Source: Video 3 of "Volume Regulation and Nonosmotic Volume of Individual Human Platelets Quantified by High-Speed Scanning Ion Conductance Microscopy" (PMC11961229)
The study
The authors use high-speed scanning ion conductance microscopy, in which an electrolyte-filled nanopipette senses the surface without touching it, to map the height of single living human platelets and measure their volume when the osmolarity of the bath is changed.

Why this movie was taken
It shows a platelet from a healthy donor, adhering to a culture dish, given a stronger shock than the 10-40% water used in most of the study. The isotonic buffer is exchanged for one with 80% water at 5:00 min; imaging continues throughout. No activator is mentioned. There is no fluorescent label: colour is height, from light blue (0 µm, substrate) through black and brown to white (1.5 µm). Single panel, top view, coarse pixels (typically 40 × 40 per scan). Stated acquisition is 7 s per frame; the printed clock runs from 00:00 to 34:54 min. Scale bar 5 µm. Room temperature. Video 2 has the same caption.

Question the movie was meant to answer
How do the height, outline and shape of the platelet change over time, if at all, before and after the shock?

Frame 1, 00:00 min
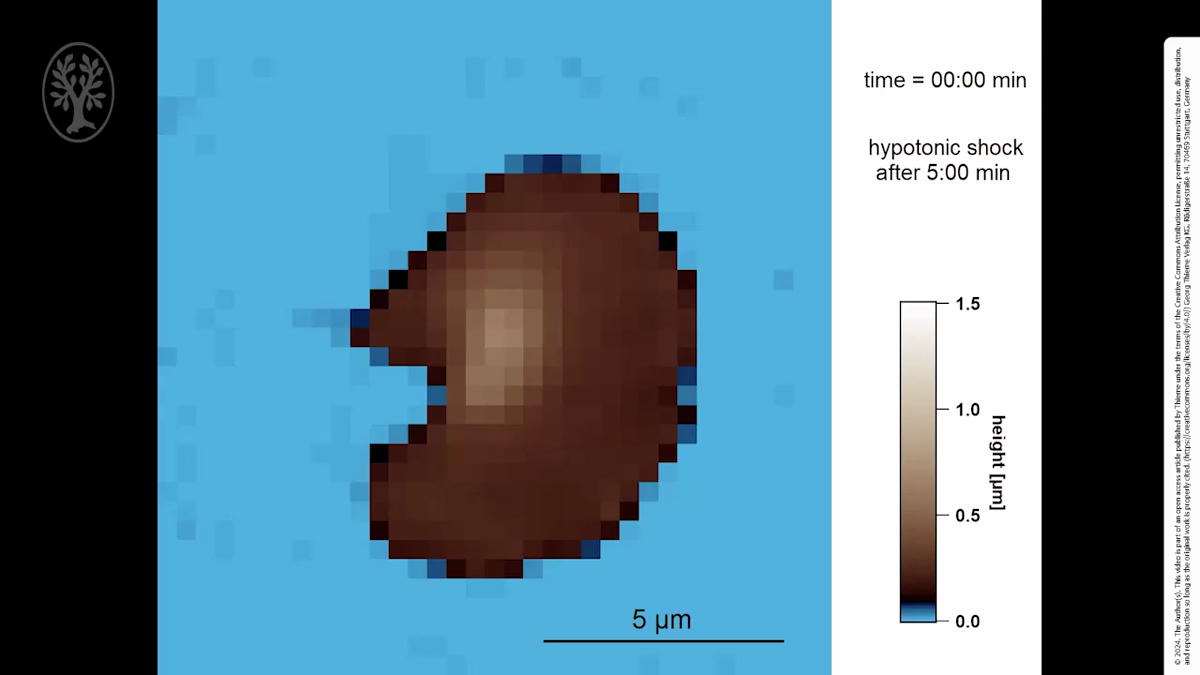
This is a single living human platelet, an anucleate cell fragment that has stuck to the dish and spread. In spread platelets generally, actin polymerisation pushes out a thin lamellipodial sheet while granules, mitochondria and other organelles gather in a thicker central mound. This cell has that layout: a sheet roughly 0.2-0.3 µm high surrounds a mound of about 0.7 µm, and the whole cell spans about 7 by 9 µm. No agonist is mentioned, so contact with the dish probably triggered the spreading. The mound sits off-centre beside a deep notch between two lobes, one of them pointed, so the sheet has not closed around the organelle-rich region. Whether the notch is still filling or is stable cannot be told from one frame.

The coming exchange for 80% water would cut bath osmolarity to about a fifth, drawing water into the cell. Platelets can accommodate swelling by unfolding surface membrane and the open canalicular system, and can recover volume by losing K⁺, Cl⁻ and accompanying water. So severe a shock could instead overwhelm the cortex or rupture the membrane. For now, in isotonic buffer, the platelet is flat and well spread, which gives the baseline for height and outline.

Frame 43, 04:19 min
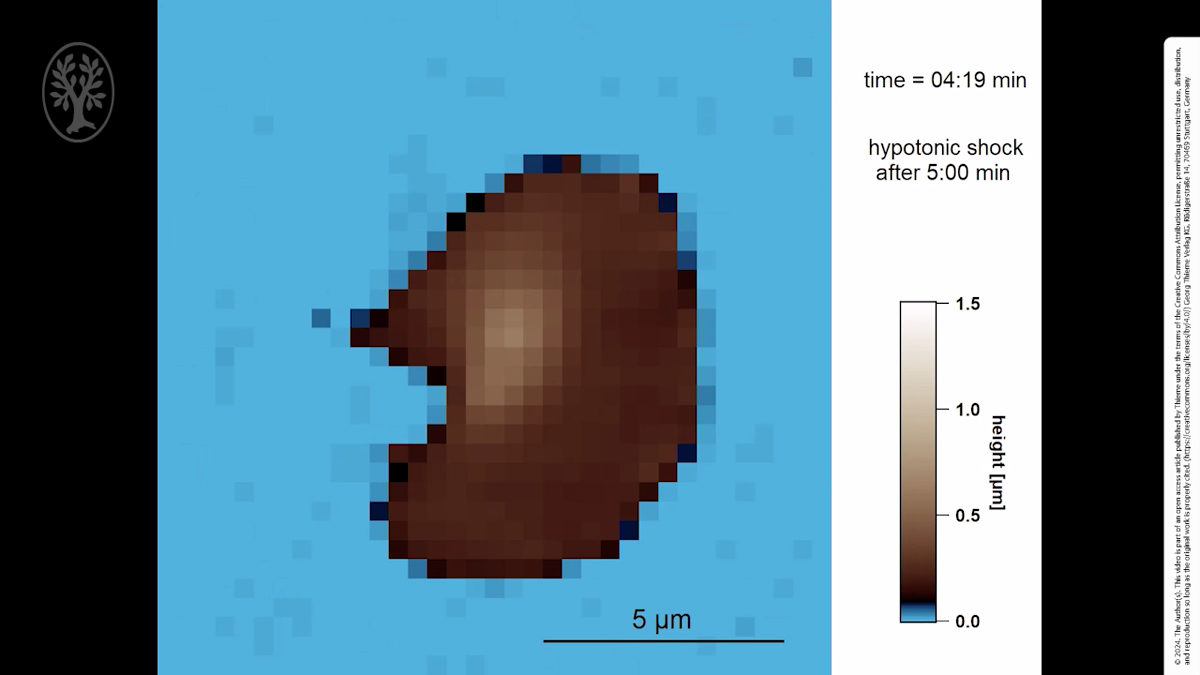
The platelet holds a steady shape in isotonic buffer, so its spreading has largely finished and there is no sign of net swelling before the shock. The notch stays open for more than four minutes, which settles the earlier question: over this period it is a stable gap, not one being filled by the advancing sheet. Adhesions and cortical actin probably hold its rim in place. Elsewhere the margin shifts by only about one 0.4 µm pixel, too little to separate slow lamellipodial movement from sampling jitter.

The organelle-rich mound stays beside the notch at roughly 0.6-0.7 µm; its peak may be slightly lower and its slope broader, perhaps from minor cytoskeletal rearrangement. A low spot recurs just beyond the pointed lobe, possibly part of a filopodium or retraction fibre too thin to resolve. With the exchange still about 40 s away, this stability means that a later, larger change in height or outline would stand out from the cell's resting behaviour.

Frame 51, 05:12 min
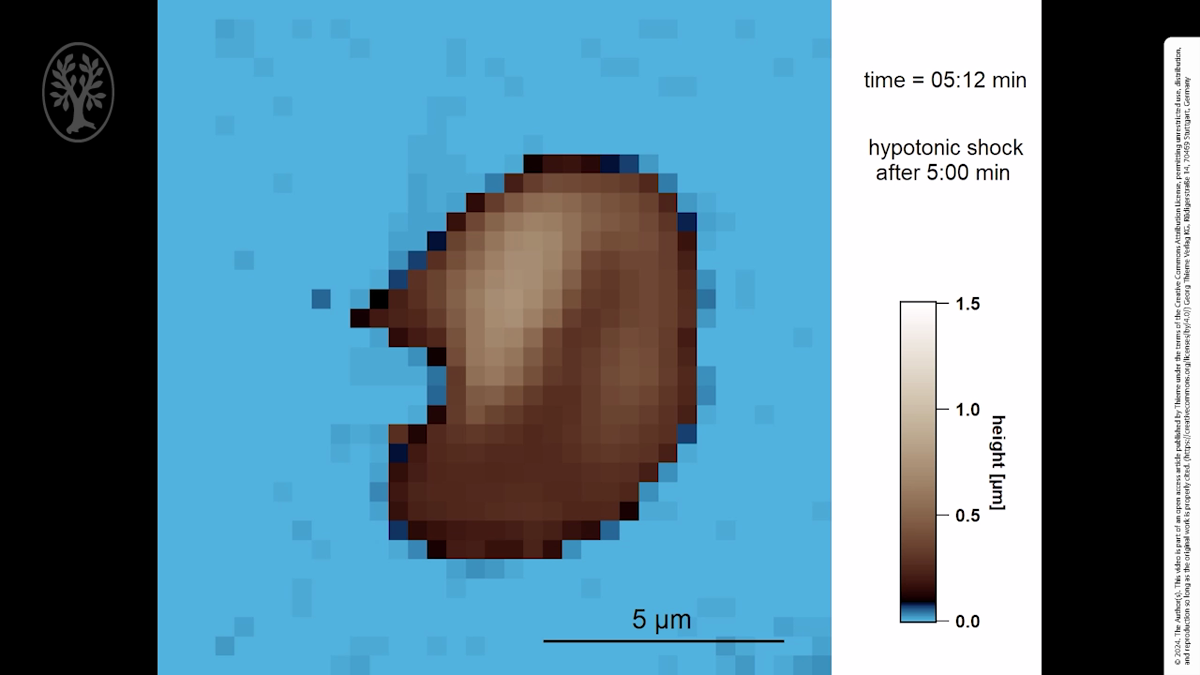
The platelet is swelling within about 12 s of the switch to 80% water, as expected when water enters down the osmotic gradient. It gains height rather than area: the organelle-rich mound rises to roughly 0.8 µm and broadens toward the lobe above the notch, while a second ridge of about 0.4 µm lifts out of the formerly flat sheet on the far side from the notch. The cell was still at baseline at 04:45, and these rises far exceed its resting fluctuations.

The footprint and notch barely change, so adhesions probably still pin the margin while the free upper membrane bulges, perhaps drawing on surface folds and the open canalicular system. The trough between the ridges and the still-thin lower lobe suggest uneven resistance from cortical actin or membrane-substrate attachments. However, each map takes about 7 s, so regions may have been sampled at different stages of swelling. There is no visible rupture or volume recovery yet.

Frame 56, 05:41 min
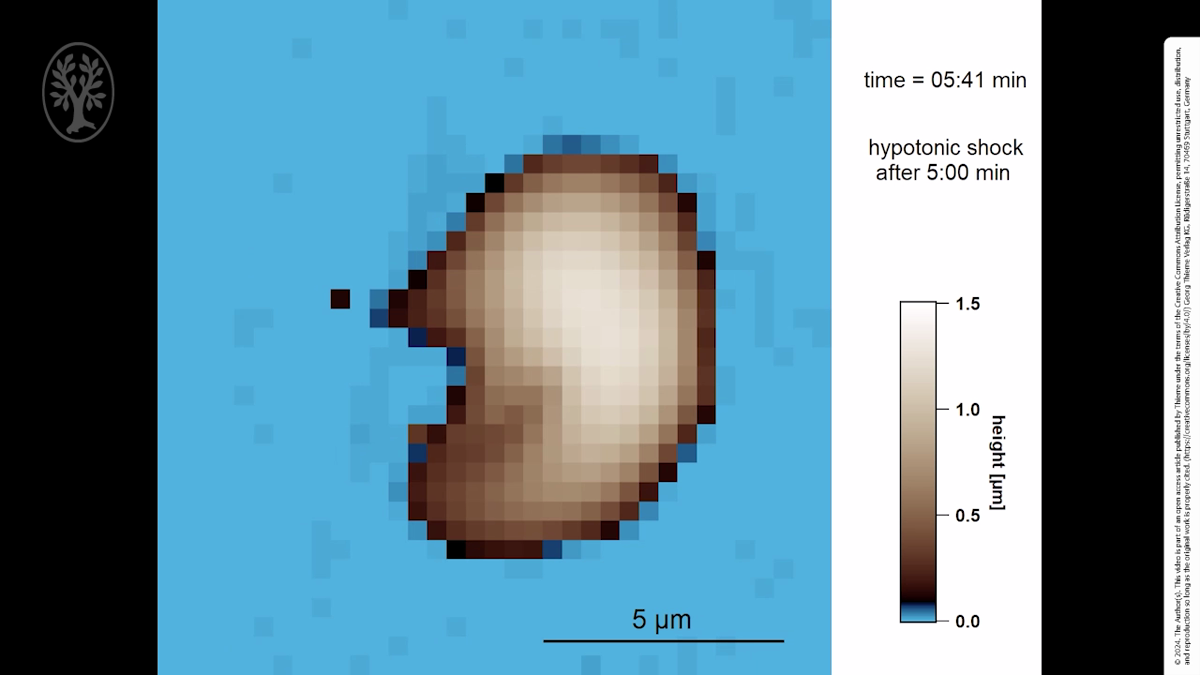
The platelet is still taking up water, and its two separate swellings have merged into one smooth dome about 1.2-1.3 µm high, against roughly 0.8 µm half a minute ago. The summit now lies over the former trough and the once-flat sheet beyond it, rather than over the organelle-rich mound. The trough's resistance was therefore temporary: rising pressure probably peeled membrane off the cortex or broke weak cortical links there, letting fluid spread through the cytoplasm. Swollen canalicular channels could contribute but are not resolved.

Outline and notch persist; the whole pattern, including the isolated low spot, moves by about one pixel, which suggests drift rather than spreading. With the footprint nearly constant, the height map gives a volume of about 28 µm³, nearly double that at 05:12 and about 2.5 times the resting 11.5 µm³. The lower lobe has risen too, but stays lowest beside the notch, where attachments probably hold the membrane down. No collapse suggests gross rupture, and any ion loss has not yet produced net shrinkage between these frames.

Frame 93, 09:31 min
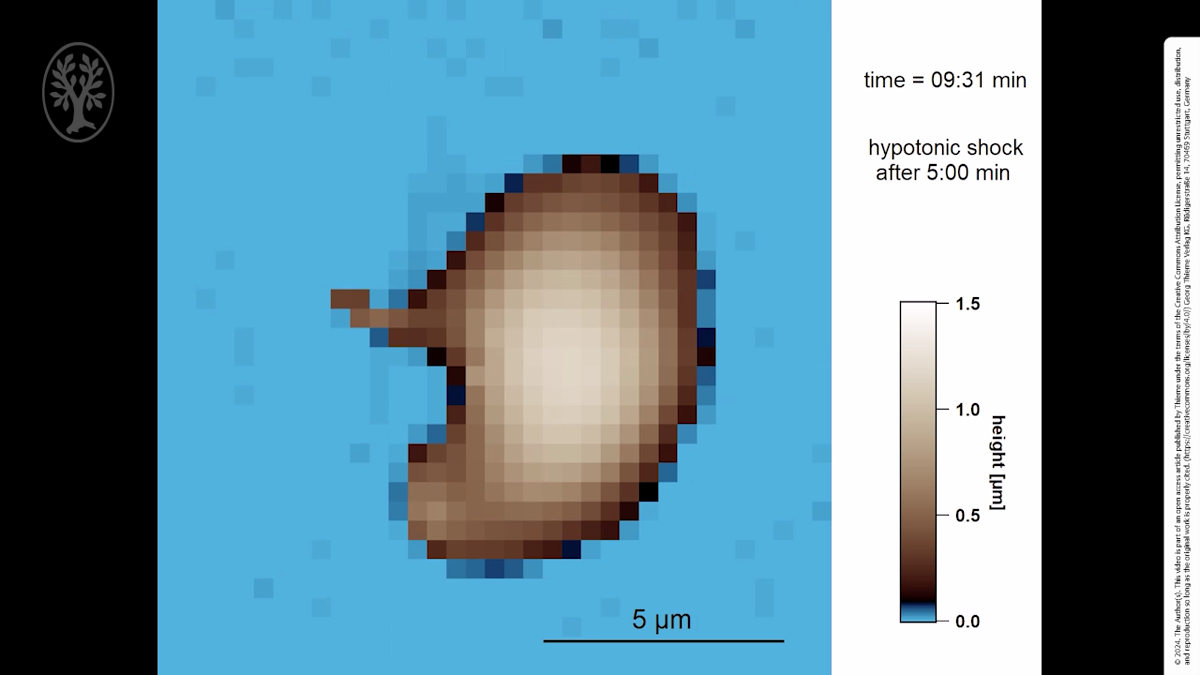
The platelet passes its swelling peak and begins to lose volume. Its dome reaches at least 1.5 µm, the top of the height scale, at 06:06-06:57, when its volume is about 33 µm³ or slightly more, nearly three times the resting value. By 09:31 the dome has sunk to about 1.2 µm and the volume to 25 µm³, so roughly a third of the gain has been given back. The outline retreats by at most about a pixel, so spreading cannot explain the fall. Net water loss, probably following K⁺ and Cl⁻ efflux through swelling-activated pathways (regulatory volume decrease), fits best; solute leak through a damaged membrane could look similar. Recovery is slower than the swelling and slows further, leaving the dome well above its resting 0.7 µm.

Some regions rise as the dome falls. From about 07:23 the pointed lobe shows a process 0.4-0.5 µm high, which by 08:14 reaches the formerly isolated spot, supporting the idea of a thin, anchored fibre or filopodium. The lower lobe's tip also bulges locally. Cortical contraction may be squeezing cytoplasm outward, though the fibre could instead be lifting off the dish or gaining actin.

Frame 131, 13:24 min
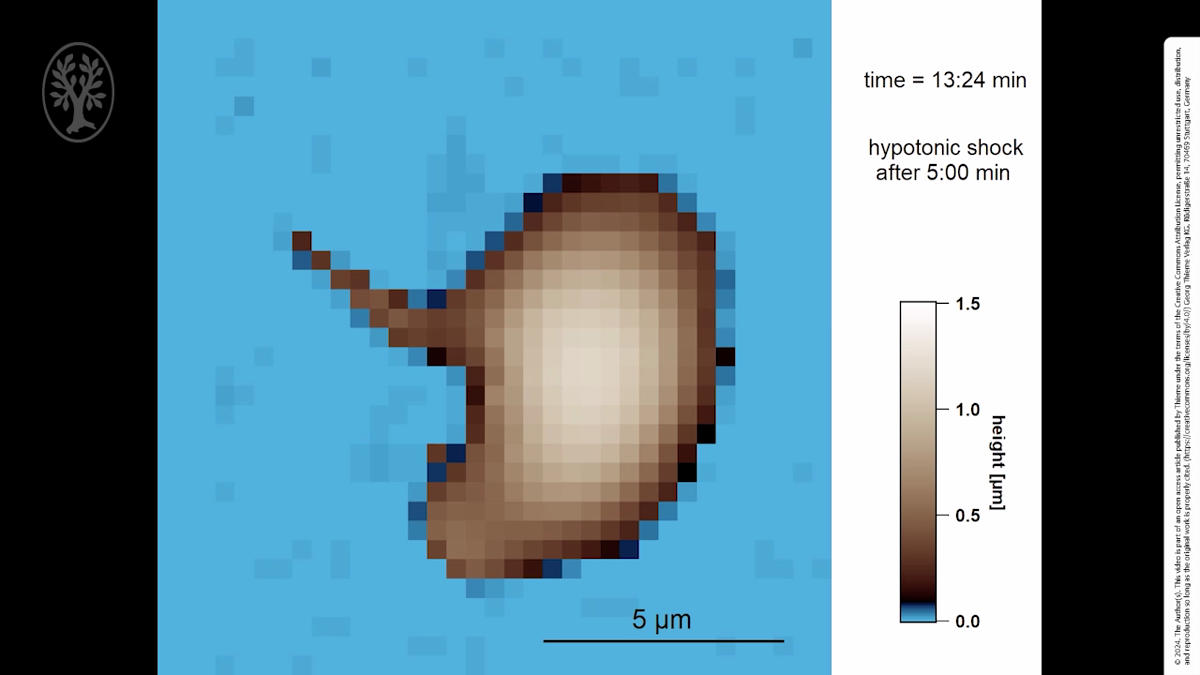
The platelet has stopped recovering volume for now and is instead extending its thin process. The dome holds at about 1.2 µm for nearly four minutes and the volume at about 25 µm³, 2.2 times the resting value, so water entry and loss are roughly balanced. Ion efflux through swelling-activated pathways may have slowed, or ongoing ion entry may now offset it. The local bulge at the lower lobe's tip has partly levelled out.

Allowing for about a pixel of drift, the process gains roughly 1.5-2 µm, about 0.4-0.5 µm per minute. Its end looks forked at 10:47-11:13, but the prong nearer the notch is only about 0.15 µm high and lies where the isolated low spot lay before the shock. That spot is therefore probably a fixed point, such as an anchored fibre or spike, and the process has grown past it along a new line. By 12:04 the spot is below detection while the process lengthens alone. This favours a filopodium built by actin polymerisation, which would mean that the cytoskeleton still works, although a pre-existing fibre lifting or swinging into detectable height remains possible.

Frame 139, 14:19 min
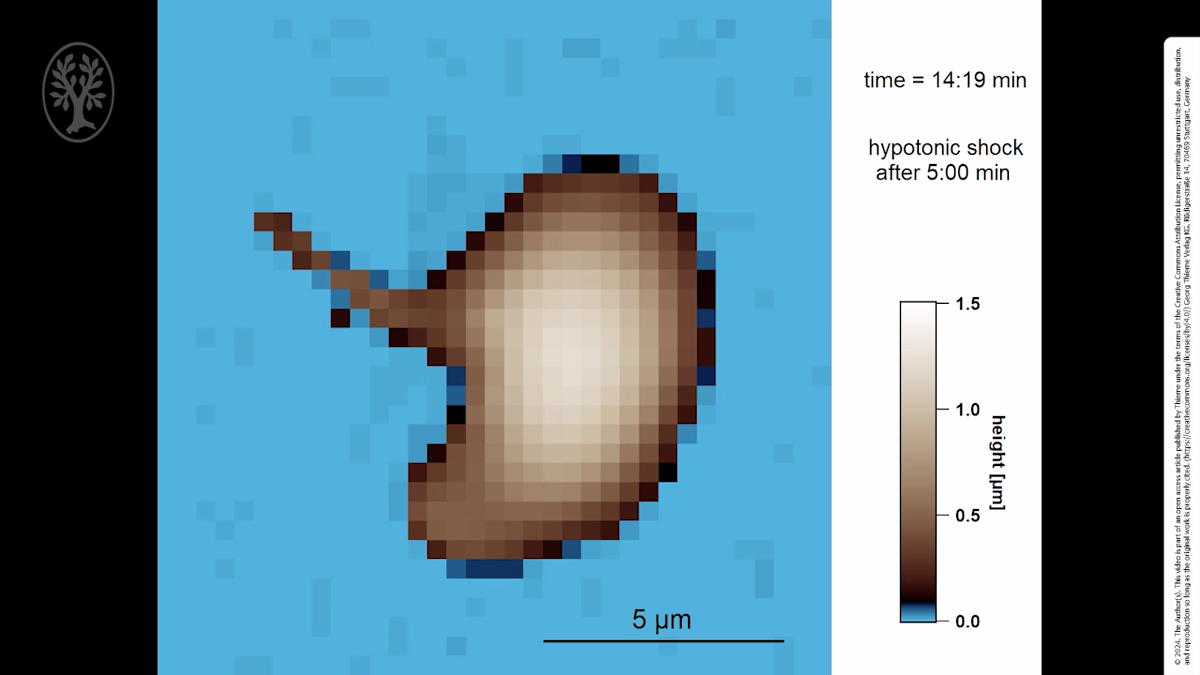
The platelet stays in its swollen steady state, more than nine minutes after the switch to 80% water. Its dome holds at about 1.2 µm, perhaps a few hundredths higher, and its outline moves by no more than the one-pixel drift. A plateau this long argues against progressive lysis, which would probably bring collapse or renewed ballooning, and fits a pump-leak balance reset at a larger volume. It does not exclude a membrane that is slightly leaky but stable.

The thin process keeps its angle. After allowing for drift, its tip gains at most about one pixel (0.4 µm) by 13:51 and then makes no clear advance, so filopodial extension may be slowing, although less than a minute is too short to tell. Actin assembly at the tip may now be matched by rearward flow or membrane tension. The notch remains open, so the attachments thought to pin its rim probably still hold.

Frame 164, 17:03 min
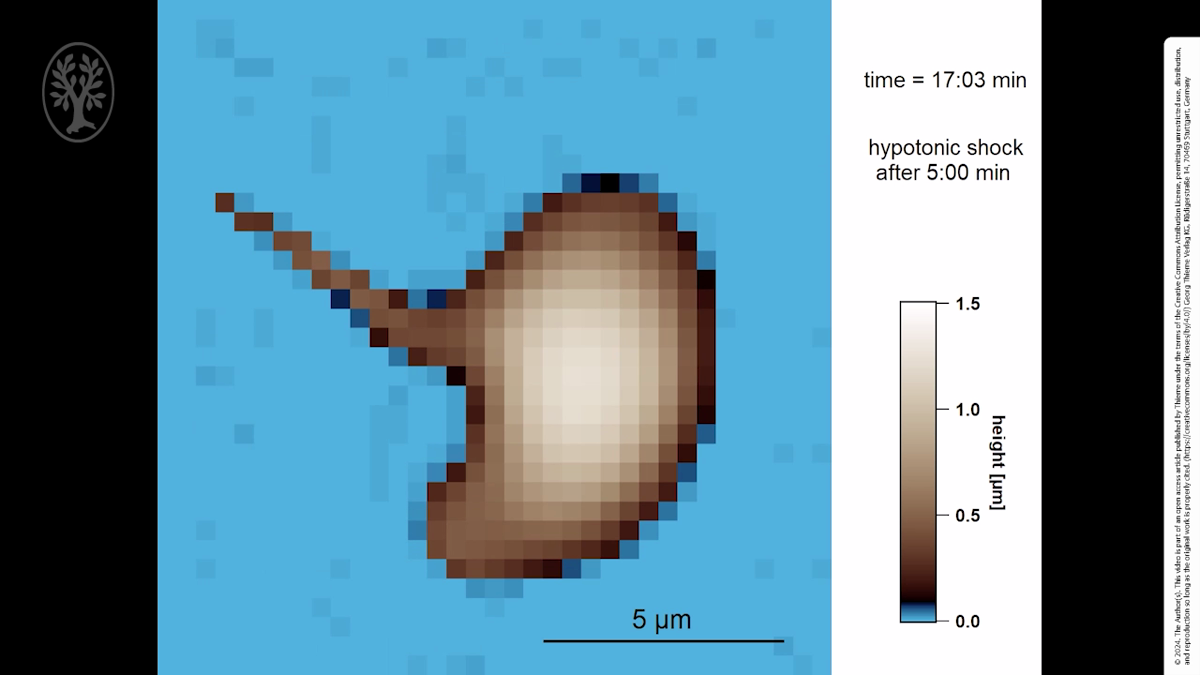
The platelet stays swollen while its thin process lengthens again, so the slowdown I suggested at 14:19 was only a pause. Allowing for about a pixel of drift, the tip gains roughly 1-1.5 µm in under three minutes, mostly by 16:08, and then makes no clear advance. Pixel sampling could exaggerate these steps, but the average rate is close to the earlier one. Growth along a nearly constant line favours filopodial actin assembly over a swinging fibre, although more of an existing fibre could still be lifting into view. As the cell's volume looks steady, swelling pressure alone seems an unlikely driver.

The dome remains near 1.2 µm, perhaps slightly higher, twelve minutes after the switch to 80% water, with no renewed volume recovery or collapse. The upper shoulder at the process's root becomes more indented; cytoplasm or membrane may be moving from the pointed lobe into the process, but this change is barely a pixel.

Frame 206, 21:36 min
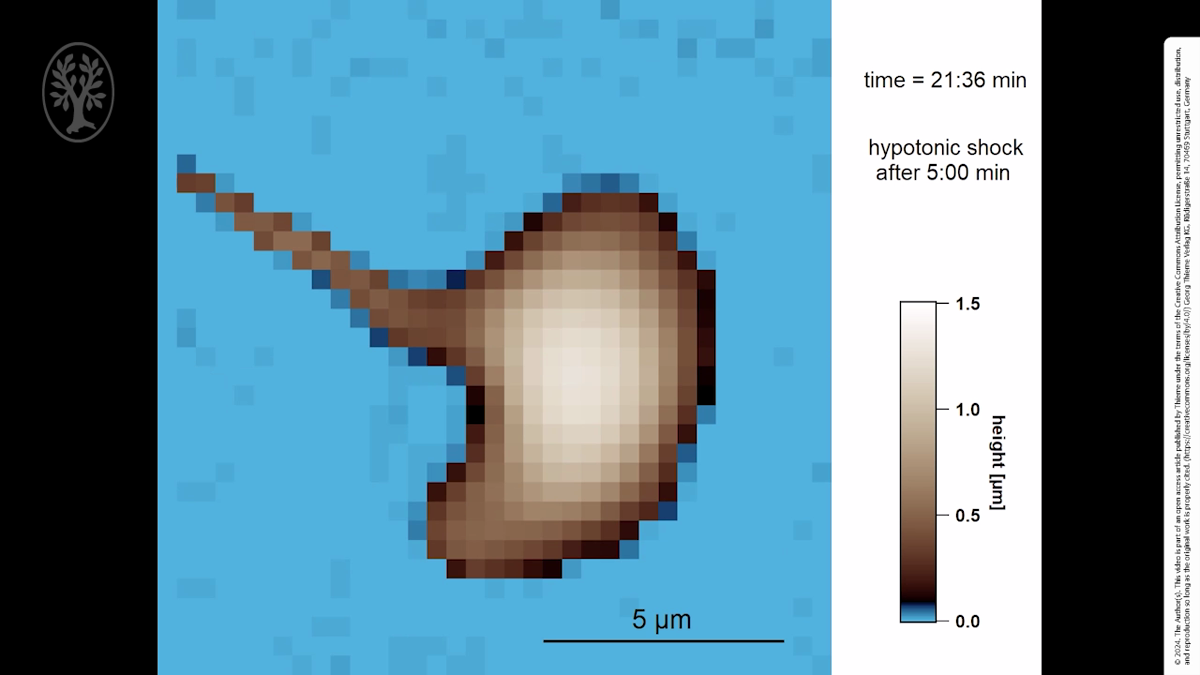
The platelet is still reaching outward from its swollen state, but more slowly. After allowing for about a pixel of drift, the thin process gains roughly 0.8 µm in small steps along the same line. That is about 0.2 µm per minute, half its earlier rate, and it now measures roughly 5 µm. Steady growth in a fixed direction still fits a filopodium built by actin assembly, perhaps slowed by membrane tension or rearward flow. At about 0.4-0.5 µm high, it seems tall for a lone filopodium, so it may be partly lifted off the dish or contain cytoplasm.

The dome stays at 1.2-1.3 µm and the volume at about 25 µm³ more than 16 minutes after the switch, with no second phase of volume recovery, so ion and water fluxes remain balanced. The indentation I noted at the process's root has not deepened, so it is weak evidence of material moving into the process. Two small spots show beside the notch until 19:46, one next to the lower lobe's tip from 17:57 and one below the process's root from 18:25. The first lies where a spot showed at 06:06-06:32 and 13:24-13:51, the second where the low spot and the fork's shorter prong lay. They are probably lasting fibre or spike tips, fixed to the dish, that the coarse scan catches only at some positions.

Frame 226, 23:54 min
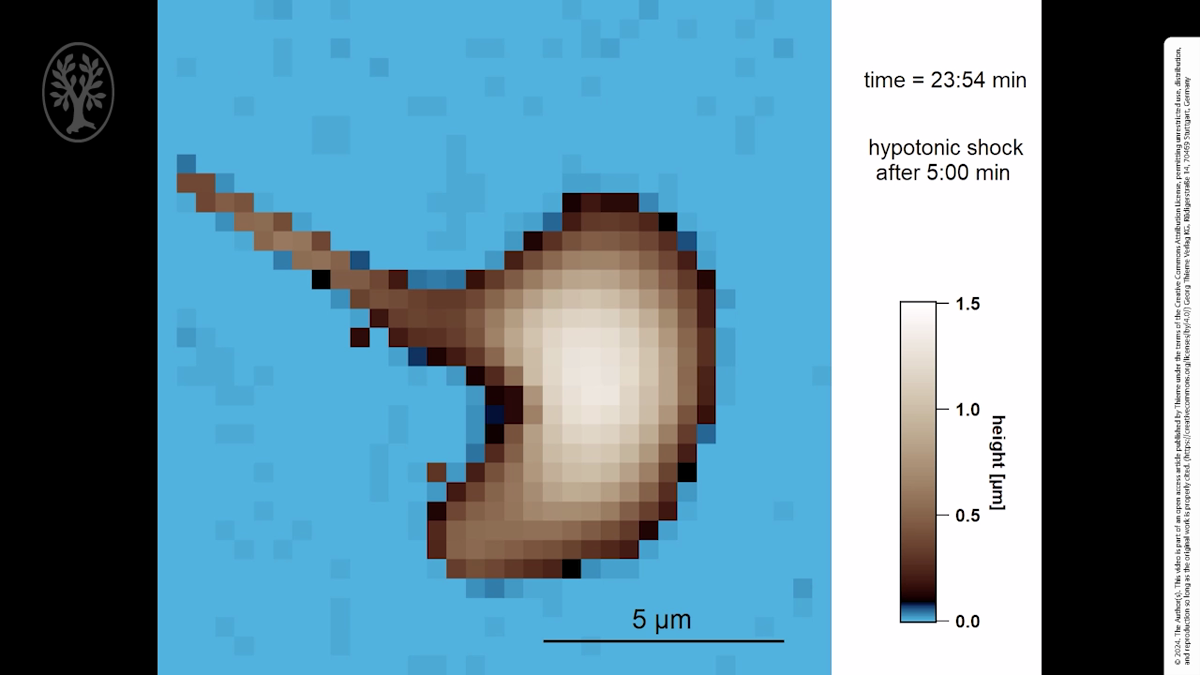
The platelet begins to pull in the rim of its notch, while its thin process stops advancing. From about 22:59 the notch margin recedes toward the dome by about 0.5-0.6 µm, leaving membrane only about 0.1 µm high where the flank had been thicker. The opposite margin stays put, so drift cannot explain it. My view that attachments pin this rim now needs qualifying: some have probably released or yielded, perhaps to actomyosin contraction or membrane tension.

The dome edges up to about 1.3 µm while the total volume does not rise, staying at about 25 µm³. Material from the flank is therefore probably shifting inward, and renewed water entry is not needed to explain the taller dome.

The small spots below the process's root and beside the lower lobe's tip show again at 23:26-23:54, in the places where they were last seen at 19:46. They stay put as the rim recedes, which supports spikes or fibres fixed to the dish. The process's tip holds its place for over two minutes, while its middle thickens to about 0.6 µm. Actin assembly may now be balanced by rearward flow as cytoplasm or filaments fill the shaft.

